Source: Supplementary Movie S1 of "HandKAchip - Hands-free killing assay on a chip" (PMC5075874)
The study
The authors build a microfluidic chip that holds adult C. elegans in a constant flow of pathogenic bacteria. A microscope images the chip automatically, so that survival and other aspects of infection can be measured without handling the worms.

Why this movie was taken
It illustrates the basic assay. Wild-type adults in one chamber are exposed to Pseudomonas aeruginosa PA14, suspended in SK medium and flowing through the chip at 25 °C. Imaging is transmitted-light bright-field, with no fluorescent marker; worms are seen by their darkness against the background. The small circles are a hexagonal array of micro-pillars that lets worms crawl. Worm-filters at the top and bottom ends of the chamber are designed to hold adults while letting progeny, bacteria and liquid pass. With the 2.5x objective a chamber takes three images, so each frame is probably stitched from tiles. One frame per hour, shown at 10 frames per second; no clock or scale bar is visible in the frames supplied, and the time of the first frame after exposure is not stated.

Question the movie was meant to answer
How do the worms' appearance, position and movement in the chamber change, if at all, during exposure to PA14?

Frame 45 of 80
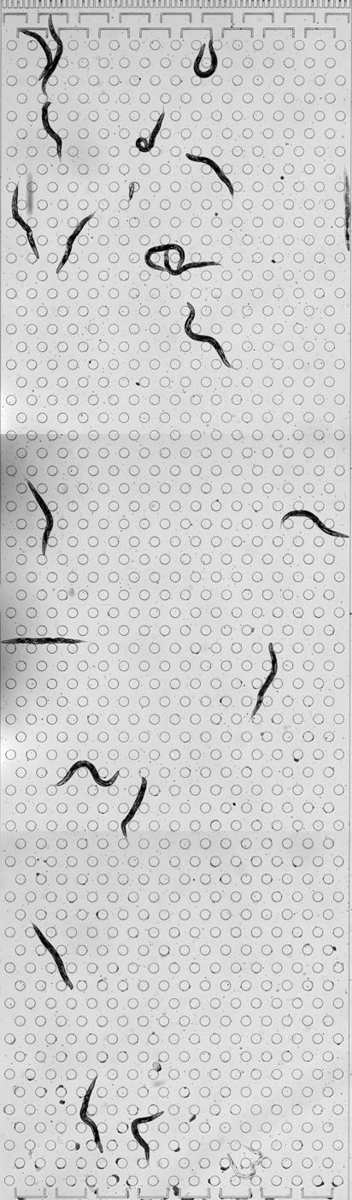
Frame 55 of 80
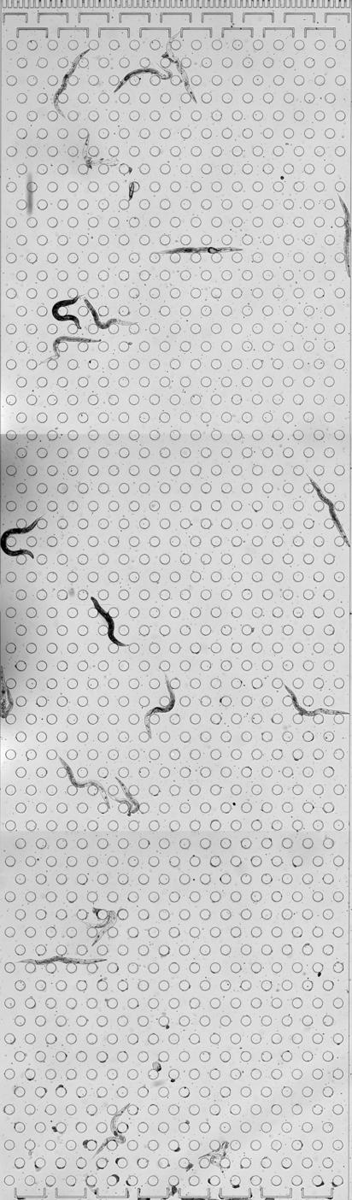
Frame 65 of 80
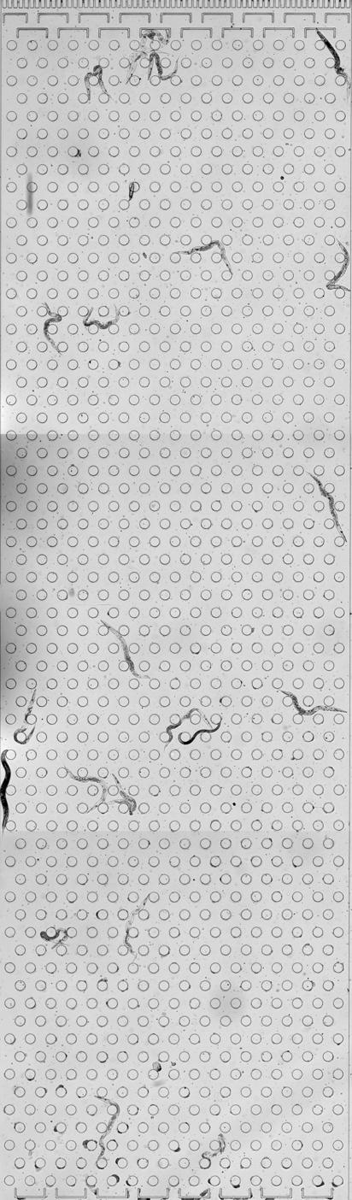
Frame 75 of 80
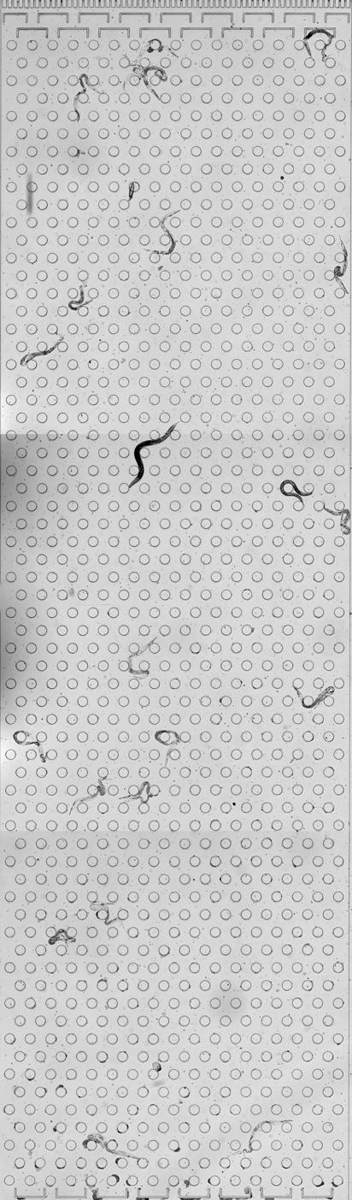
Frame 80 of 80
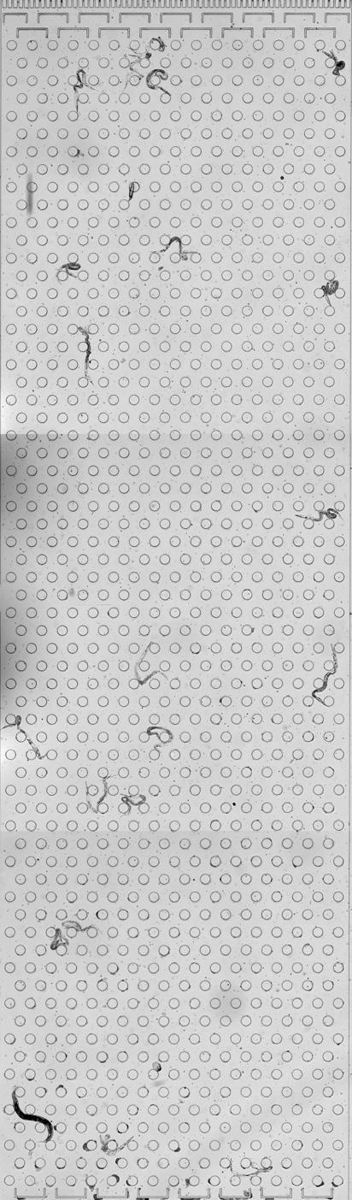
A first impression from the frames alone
The identity and origin of the last large worm is unresolved; it may have entered from outside the view or be grown progeny. In frame 55 three dark bodies remain, all fairly short. By 57 two of them, in the upper-middle left region and the lower-middle chamber, appear pale in place, yet two dark adult-sized worms are visible, one on a side wall and one in the upper corner. So at least one was probably out of view or inside a filter at 55; a dark body lies along the lower filter at 52. Frames 73-77 show a very dark, intact, thick worm. Known: at 25 °C an embryo can become an adult in roughly two to three days, so a worm hatched in the first hours could be adult-sized late on. Inference: the survivor may be an original that sheltered in the filter or channel, or early progeny, rather than a resistant founder. This weakens my earlier preference for an original, and matters for any survival count from the chip.

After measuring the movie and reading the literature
The last large worm is probably an original
The apparent extra worm between hours 55 and 57 is a counting error: two moving adults are visible throughout while a third dies, and the one that lasts to the end is already adult-sized and does not grow, so it is probably one of the worms first loaded.

What cannot be tested comes first. Images are hourly, so the last worm cannot be tracked to one loaded adult; it is missing in frame 66, and I did not link it before 54. It is also unusually dark for its time: only 3 of 77 measurements of worms in frames 42-47 are as dark, and 15 of 77 as long. That keeps a small place for a younger animal.

The puzzle itself disappears. The first reader saw three dark bodies at 55, thought two had faded by 57, and needed an extra adult. Frame 56, absent from the supplied stills, shows a long mobile worm, a shorter mobile worm and a dying worm paling in place. The two mobile worms are in view in 4 of 4 frames, 54-57; one body paled, and none had to enter. The pale body beside the upper-left worm was already a carcass at 53.

The shorter worm stops in the upper right corner by 60-61 and fades. A large mobile worm is seen in 26 of 27 frames from 54 to 80. At 54 it is already near 1 mm, by the pillar pitch of Movie S2, and in 22 measured frames over 26 h it does not grow; it shortens slightly.

Could it be grown offspring? Time alone allows it: about 39 h from hatching at 25 C when well fed. Such a worm should have passed through a thin stage. Pasting real thin worms into earlier frames, the search recovered 37 of 42 in frames 27-33 and 40 of 60 in 34-43, yet it found only an edge fragment at 29 and nothing in 34-43. Growth out of view is untested.

Thin mobile worms do occur at 61-76. Offspring is an inference, and growth only a hint, because measurements pool at least two animals.

A body in the cropped lower filter at 51-55 makes sheltering possible but not necessary. Nothing shows that the survivor is resistant.

The paper plots this outcome for the population: a few percent of wild-type worms alive after 55 h in Figs 2C and S2C. Its filters are designed to hold adults and pass progeny, and it says tracking needs faster imaging. I found nothing there on grown progeny in late counts; the NemaLife paper treats progeny mixing as a familiar problem. The other movies do not reach this period.

Verdict: a surviving original, about 88%, for one worm in one chamber. The mismatch is a miscount from skipped frames; exact identity stays open.

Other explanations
1. An original that sheltered in the lower filter or at a wall, or swapped places with another original: 20-25%, contained within the 88%. For: a body in the lower filter at 51-55. Against: not needed for the count.
2. Early progeny grown to adult: about 8%. For: well-fed development takes about 39 h from hatching at 25 C (PMC9047341), so time allows it; A is darker than nearly all originals of 42-47; thin worms of 57-75 px do occur late. Against: no half-grown worm found at 34-43; no growth after 54; 3.7 times the darkness of the thin worms. Growth outside the view before entry is untested.
3. Adult entering from outside: about 3%. Against: filters hold adults; no rise in count at 54-57. The side worm inlet (Fig S1) is out of view.
4. Stitching or duplicate-frame artefact: about 1%; no duplicated frames by frame difference. A stitching gap could explain the absence at 66; not tested.
Separate question, worm B as progeny: about 10%. Its length and darkness are ordinary among originals then: 18 of 77 measurements at 42-47 and 9 of 33 at 48-53 have length under 72 px and darkness 500-700.

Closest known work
PMC5075874 (source, opened) is nearest: it plots late survivors as a population tail. Left as new: only the tracing of one movie's last worm and the sighting of thin, possibly growing, worms at 61-76 h.
PMC7530743, NemaLife chip (opened, passages): pillar chip with sieves for progeny removal; says progeny are why labs use transfers, FUdR, sterile strains or size filters. Same problem, no pathogen.
PMC9047341 (opened, passages): about 39 h from hatching to adulthood at 25 C; gives the time limit, but not on PA14.
PMC2895663 (seen in search, not opened): course of P. aeruginosa infection.

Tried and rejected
Automatic count of large bodies alone: it merges touching worms and misses edge worms (frames 59, 60, 63, 66, 72, 74), so frames 53-80 were checked by eye. Linking individuals by position: rejected, worms move too far in an hour. Width alone: rejected, about 5 px at this resolution.
Thin-worm growth slope (+1.22 px/h, p=0.0009, 10 chosen measurements): kept only as a hint. It pools at least two animals (two coexist at 73), omits coiled ones, and includes frames 62, 71 and 76 that may touch carcasses or debris; their darkness does not rise significantly (p=0.06).
Frames 20-26 were not usable for the half-grown search because clumped specks gave false hits. Literature searches gave no closer match.

